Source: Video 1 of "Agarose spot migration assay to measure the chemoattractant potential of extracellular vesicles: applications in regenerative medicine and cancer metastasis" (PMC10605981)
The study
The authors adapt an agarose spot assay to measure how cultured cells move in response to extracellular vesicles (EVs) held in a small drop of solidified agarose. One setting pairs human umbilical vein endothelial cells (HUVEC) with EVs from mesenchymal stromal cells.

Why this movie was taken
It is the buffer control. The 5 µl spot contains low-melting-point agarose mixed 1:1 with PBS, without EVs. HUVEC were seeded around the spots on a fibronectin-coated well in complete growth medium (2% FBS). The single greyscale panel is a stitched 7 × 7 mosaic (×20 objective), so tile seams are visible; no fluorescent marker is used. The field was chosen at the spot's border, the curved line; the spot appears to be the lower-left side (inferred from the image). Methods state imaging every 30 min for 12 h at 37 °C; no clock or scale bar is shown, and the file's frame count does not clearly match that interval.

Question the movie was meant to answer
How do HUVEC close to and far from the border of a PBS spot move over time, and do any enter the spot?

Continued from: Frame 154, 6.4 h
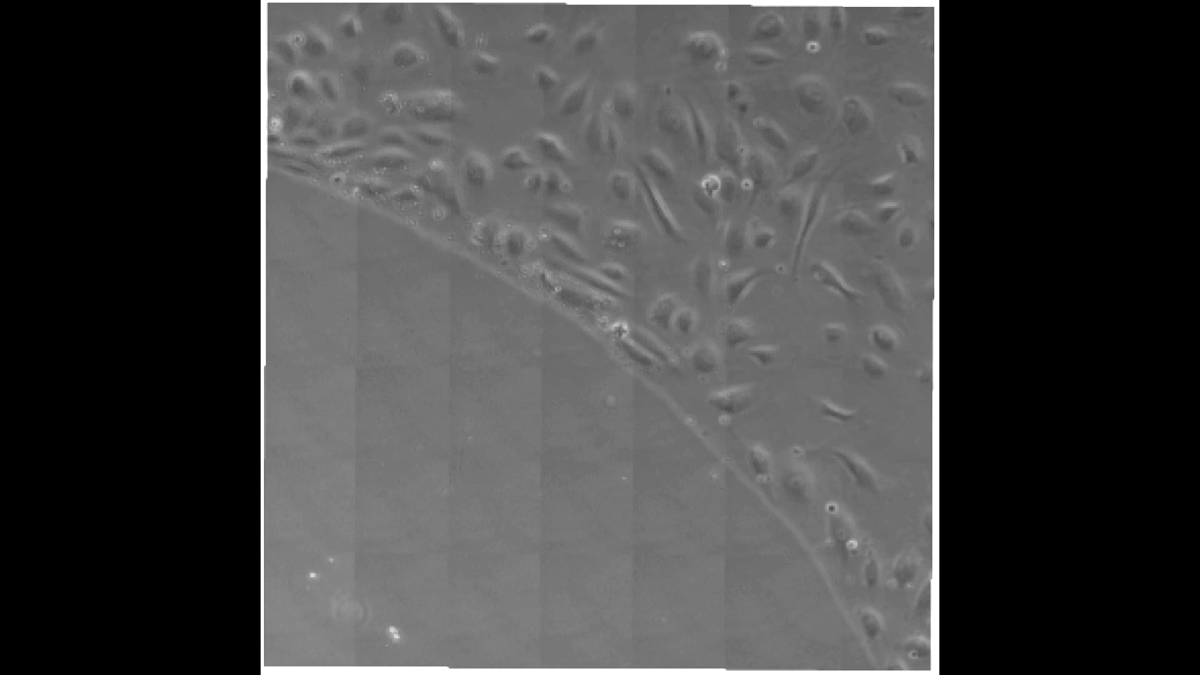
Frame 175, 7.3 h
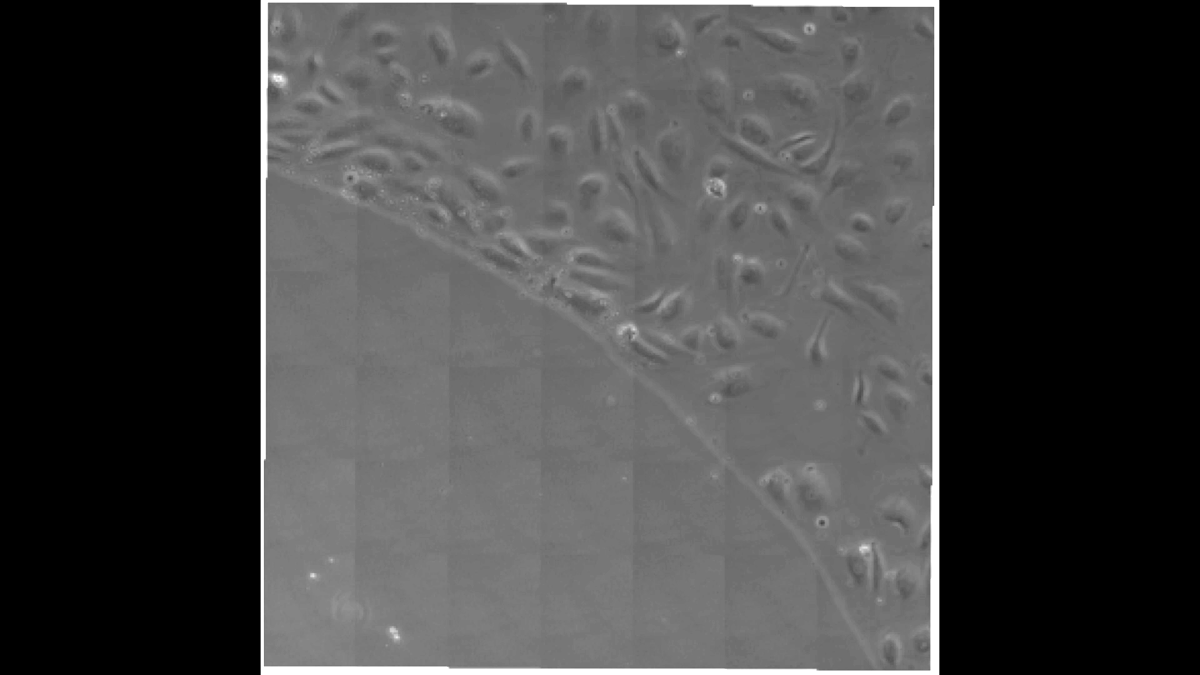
The endothelial cells continue to divide and repolarise, with no net drift toward the PBS spot. In the upper field, away from the edge, an oval cell rounds and brightens, then gives way one acquisition step later to two small bodies that persist as neighbouring cells, probably its daughters.

In mid-field, a thick spindle widens at one end, then flattens into a faint, broad sheet. Probably a lamellipodium spread and adhered there as cortical tension eased. The long far-side spindle pulls its body up into a short, tapered cell while its tail stretches thin; by the end the far part of that tail lies detached on the fibronectin, so the rear probably tore or was shed rather than releasing cleanly. A neighbour beyond it bends into a long curve in the same step. Another cell elongates with a trailing process, its body shifting obliquely toward the lower field.

Along the border, compact granular cells become narrow and parallel to the gel, again fitting contact guidance. The droplet-laden mid-field cell is now smooth and intact, so it has probably cleared its vacuoles. The irregular sphere remains undivided, and no spread cell has entered the spot.

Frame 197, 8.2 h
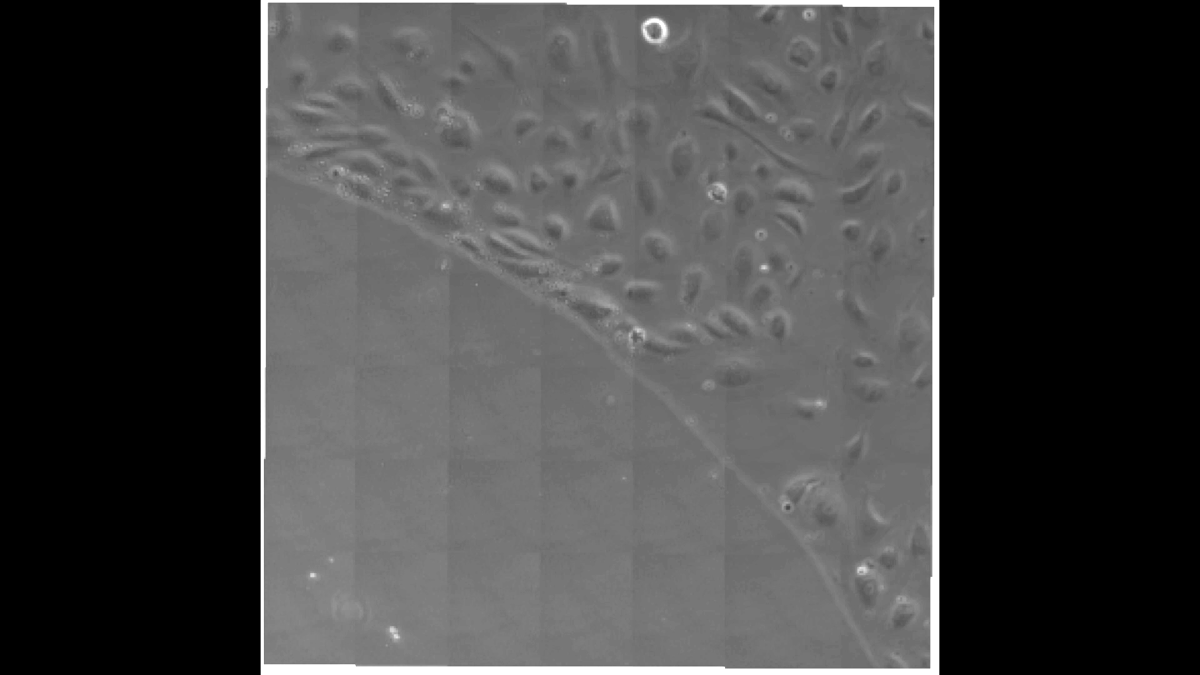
The endothelial cells divide in a small burst away from the gel. In mid-field, a small cell beside the irregular sphere and a compact cell nearby both round into bright rings, and one acquisition step later flatter cells replace each. The first leaves two small, dark cells that then separate, probably as the daughters regain adhesion and migrate independently. The irregular sphere persists through its neighbour's division, again favouring a dead or dying cell. In the upper field, a compact, bright-edged cell gives way to two small cells, while another has just rounded fully, probably entering mitosis.

Two long, faint mid-field cells shorten within about two steps, one to a triangle and the other to a compact oval. Rear release and actomyosin contraction probably outpaced protrusion, so the spread sheet noted earlier was transient.

At the border, narrow cells stay packed along the gel, while a sparse stretch nearby remains unfilled. No spread cell has entered the PBS spot, so local proliferation still does not translate into invasion.

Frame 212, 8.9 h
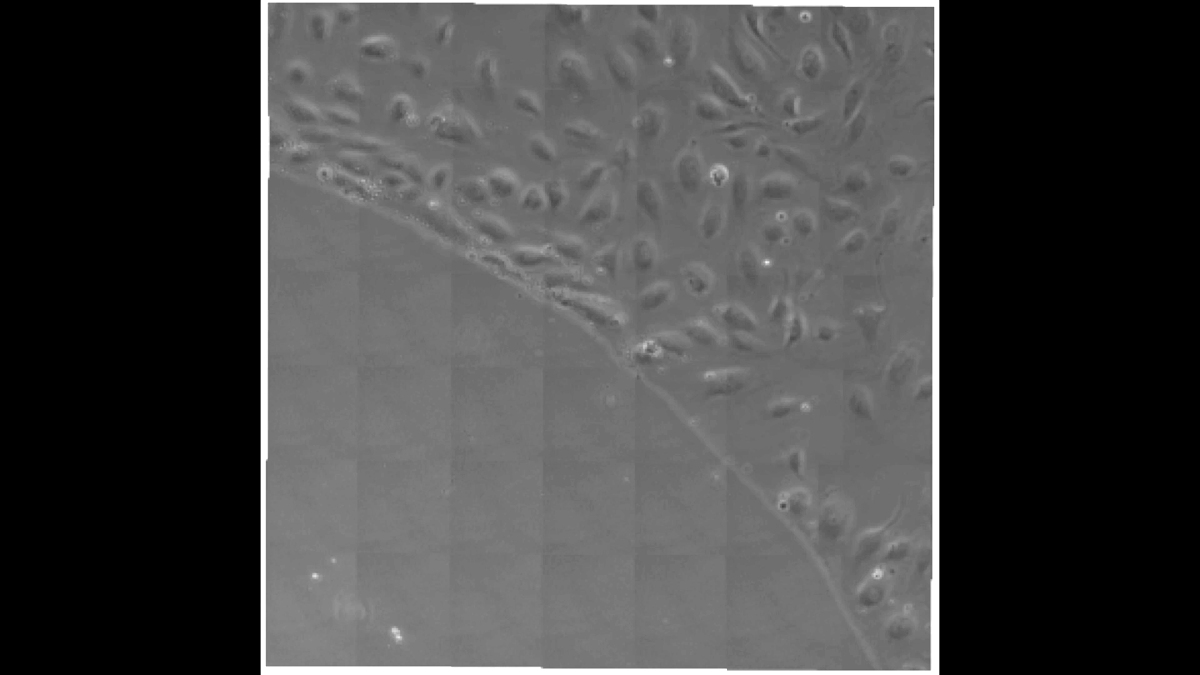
The endothelial cells complete another division, while individual movements still do not add up to attraction. The fully rounded cell in the upper field disappears within one acquisition step and flatter cells occupy its place, supporting mitosis, although neighbours make its daughters hard to identify. Next to the irregular sphere, two small, dark cells stay compact as they shift together, so regaining a broad lamella probably takes longer than exiting mitosis.

The long, curved spindle loses its extended process, again consistent with rear release and recoil. In mid-field, a granular oval cell becomes rounder with a dark centre; this may be contraction or early mitotic rounding.

At the lower border, a small cell appears to crawl toward the gel over two steps, while the crescent cell at the edge compacts and its broad neighbour shifts away. The bright granular mass slides along the edge, apparently with underlying cells. That approach stops short of the gel, much of the sparse stretch stays open, and no spread cell has entered the PBS spot.

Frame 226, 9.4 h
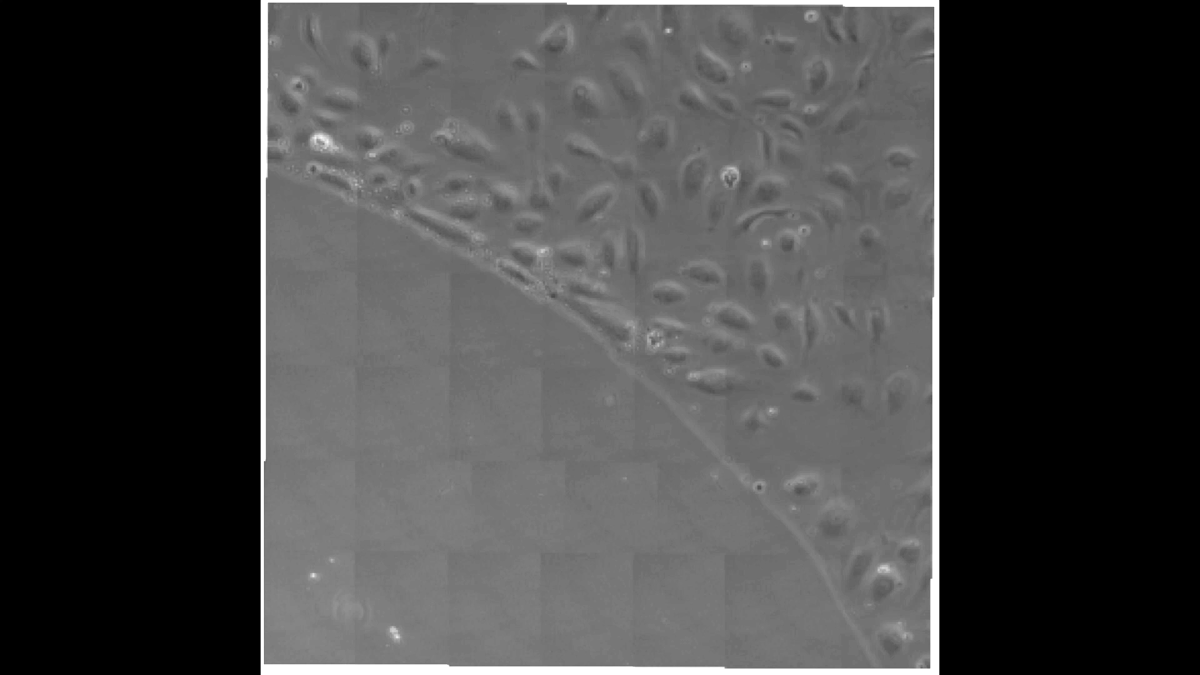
The endothelial cells are still cycling near the gel, but their movement there reverses rather than converging on it. Just behind the upper border, an oval cell rounds into a bright sphere, and one acquisition step later a smaller, dark-centred cell lies near its place, probably a daughter, though its sister is hard to pick out. Closer to the edge, a bright, compact body appears where a long spindle had lain; early mitotic rounding or contraction could explain it.

In mid-field, the granular oval cell flattens and lengthens without dividing, so my suggestion of early mitosis now looks unlikely. Near the irregular sphere, which is still undivided, a cell bends into a long, thin arc, perhaps around its small neighbour.

At the lower border, the small cell that had approached the gel appears to turn back, and the tailed cell withdraws its process. Without a sustained cue, polarity is probably short-lived. No spread cell has entered the PBS spot, and the sparse stretch stays open.

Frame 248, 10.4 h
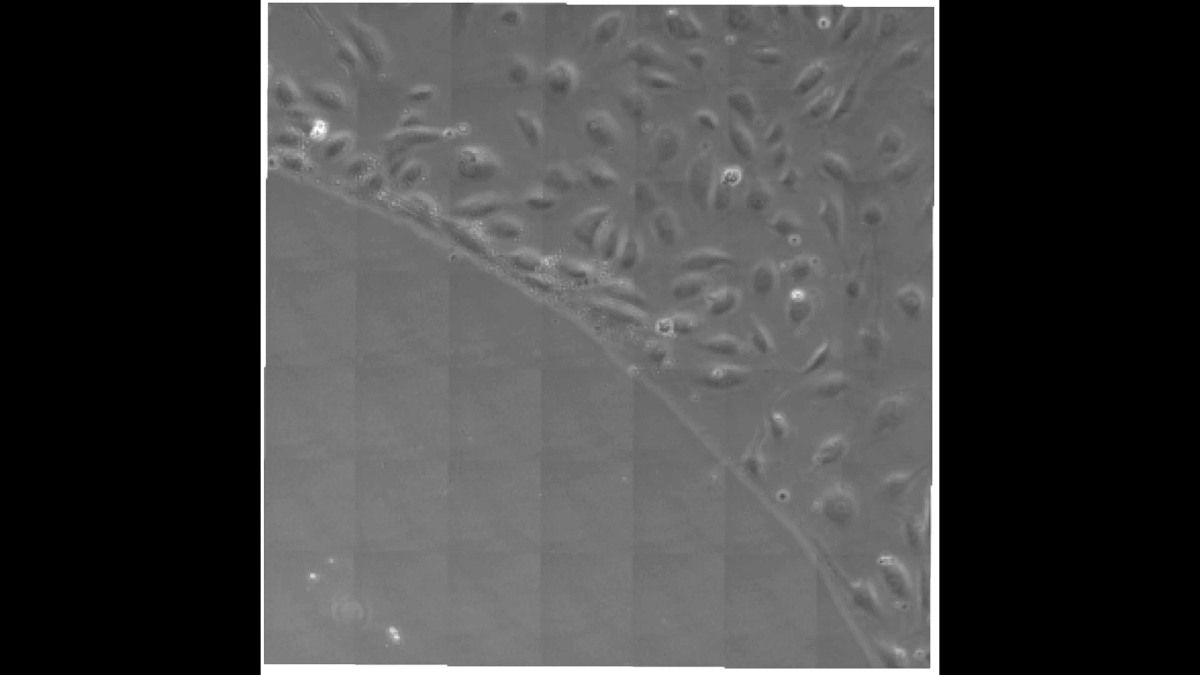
The endothelial cells now recolonise some of the bare edge, but movements in the opposite sense continue. At the lower border, a small cell crawls down to the gel over about three acquisition steps and flattens against it, trailing long processes outward, and a second tailed cell follows. Nearby, a granular cell moves away. Farther down, another lengthens along the edge with a thin process hugging it. Open space probably lets wandering cells reach the gel, where contact guidance turns them, so filling the sparse stretch needs no attractant.

In the upper mid-field, a spindle brightens into a lens, and one step later two narrow, dark cells lie there, probably daughters. Behind the upper border, the dark-centred cell of the last note gives way to two small, dark cells side by side, which makes the division there clearer. The arc-shaped cell straightens, then retracts into a compact body, again fitting rear release and recoil. Closer to the border, three cells pack side by side.

The bright body near the upper edge remains undivided, making the mitotic rounding I suggested less likely. No spread cell has entered the PBS spot.

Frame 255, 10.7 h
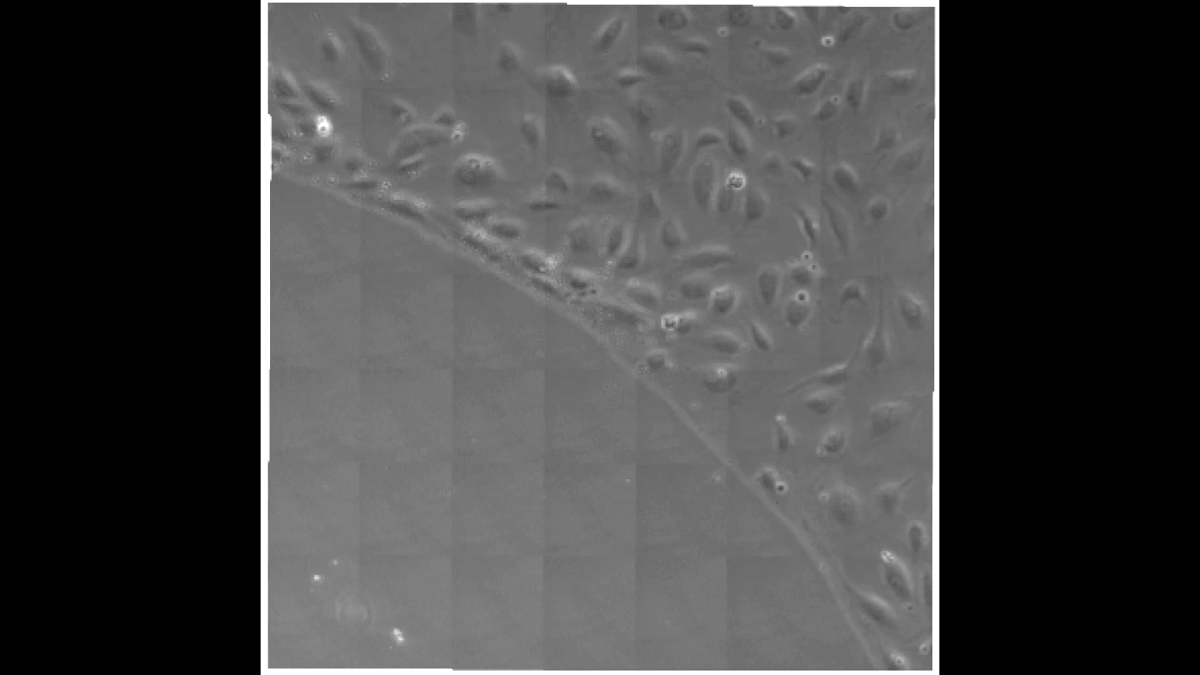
The endothelial cells are mostly retracting processes and repolarising, and reaching the gel still does not lead to entry. At the lower border, the small cell that had flattened against the edge loses its long outward processes and compacts beside it. The second tailed cell also shortens, without closing on the gel. Farther down, the cell hugging the edge largely withdraws its thin process, and its body shifts along the border. Rear adhesions are probably releasing under actomyosin tension within one acquisition step.

Away from the gel, cells do the opposite: one becomes long and thin with a fine process, and a broad, faint cell tapers with a long tail pointing away from the spot. The three packed cells partly separate, so that contact was transient. Near the upper border, cells flatten into narrow shapes parallel to the edge, again fitting contact guidance.

No division is clear in this step. The irregular sphere and the bright body near the upper edge remain undivided, and no spread cell has entered the PBS spot.

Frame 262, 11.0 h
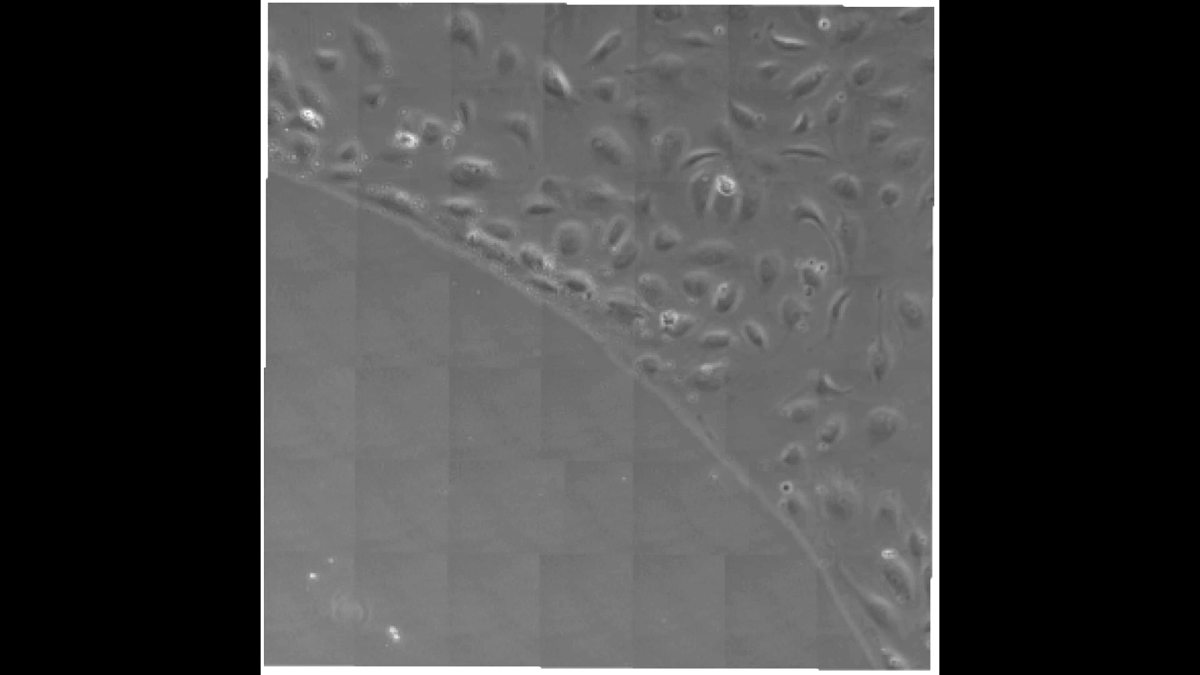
The endothelial cells are changing shape abruptly while their motility stays undirected. Just behind the upper border, a broad, arched cell is lost within one acquisition step, and a bright, compact body lies in its place beside smaller, flatter cells. Its adhesions have probably been released as cortical tension rose; mitotic rounding is possible, but the irregular outline also allows contraction or dying. The older bright body nearby turns into an elongated, lumpy shape without clear daughters. In the upper mid-field, an oval cell narrows into a bright lens, perhaps entering mitosis.

Farther out, one cell draws out a long, curved tail while another thins into a slender spindle. The long oblique spindle shortens to a small triangular body, again fitting rear release and recoil. Near the lower border, a small cell slides along and slightly away from the gel. The irregular sphere remains undivided, the sparse edge stays mostly open, and no spread cell has entered the PBS spot.

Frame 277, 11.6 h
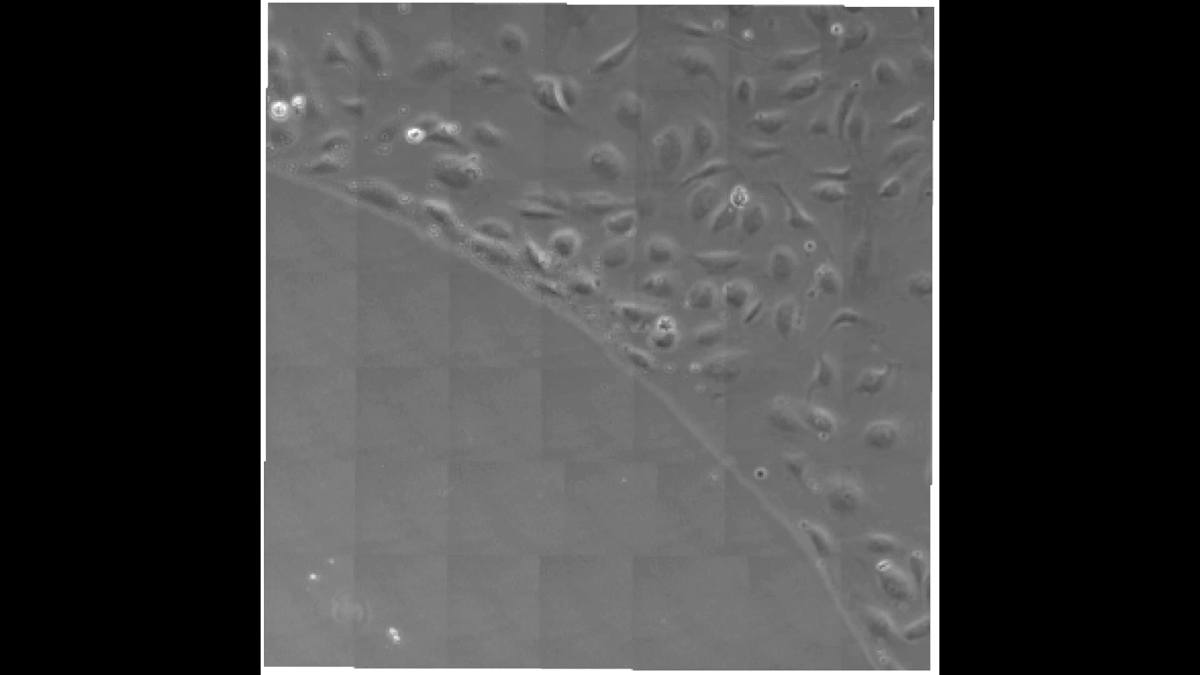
The endothelial cells turn along the gel rather than enter it, even this late in the recording. Near the lower border, a compact cell slides down to the edge and elongates against it, and another at the upper end of the bare stretch changes from rounded to spindle-shaped along the gel. Both fit contact guidance. Adhesions and actin bundles may line up along the fibronectin beside the agarose, or the cells may simply avoid bridging a surface they cannot grip, as myofibroblasts do on fibronectin stripes (PMC7357833).

Farther out, one cell loses its long curved tail and extends a thin process in roughly the opposite direction, while the slender spindle becomes compact for one step and then appears to stretch again. Rear release and repolarisation still share no axis.

The upper mid-field lens flattens as a neighbour appears to crawl against it, so the mitotic entry I suggested there now looks unlikely. Behind the upper border, bright, compact bodies persist for two acquisition steps without clear flat daughters, which favours contraction or dying over the quick divisions seen earlier. The irregular sphere also stays undivided. Most of the bare edge remains open, and no spread cell has entered the PBS spot.

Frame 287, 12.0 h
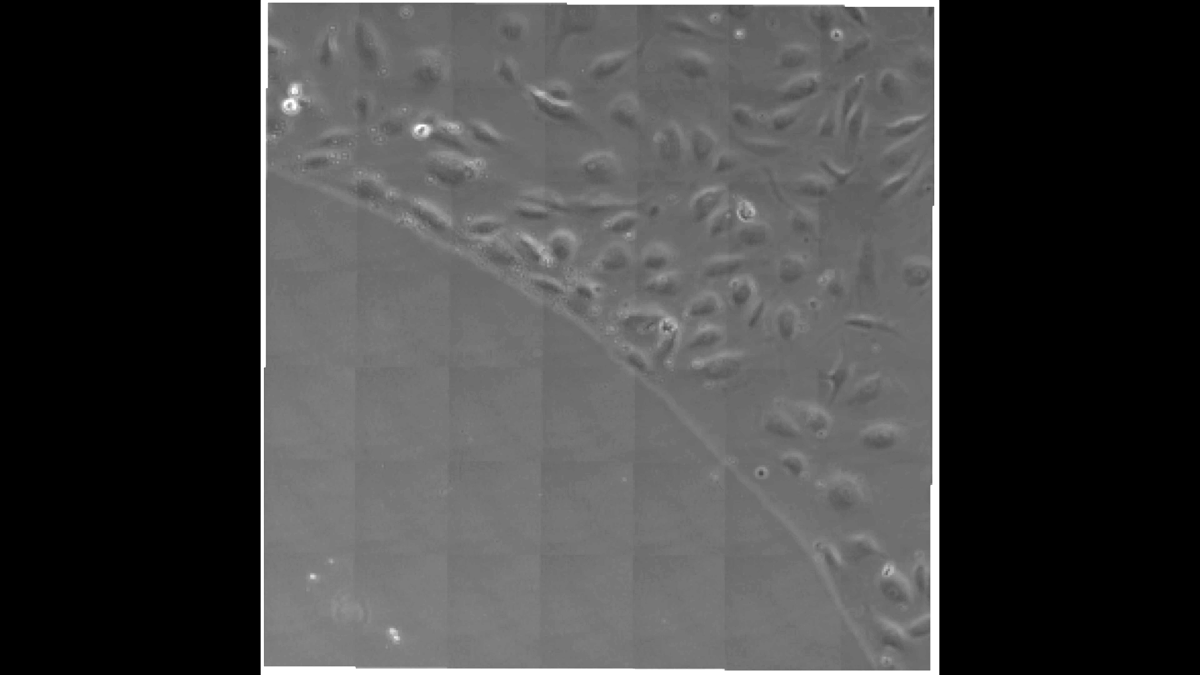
The endothelial cells are still repolarising along different axes as the recording ends. Far from the gel, one cell straightens from an arc into a spindle and another forms a V, while a tailed cell contracts ahead of a thin strand, probably its late-releasing rear. Along the upper border, one cell lengthens parallel to the gel as its neighbour becomes compact, and a lower-border cell narrows and slides along the edge. Contact guidance therefore still turns motility sideways.

No division is clear in this single acquisition step. The bright bodies behind the upper border and the irregular sphere shift but stay undivided, again favouring dying or poorly attached cells.

Much of the bare edge remains open, and no spread cell has entered the PBS spot. Motile, proliferating cells thus reach this edge without visibly invading. In the two companion recordings with EVs in the agarose, HUVEC do spread beyond the edge, so agarose need not be an absolute barrier and a missing attractant is the likelier reason here. PC-3 cells likewise stay out of spots without chemokine but crawl under loaded ones (PMC5430824). A difference in how tightly each gel seals to the floor remains possible.

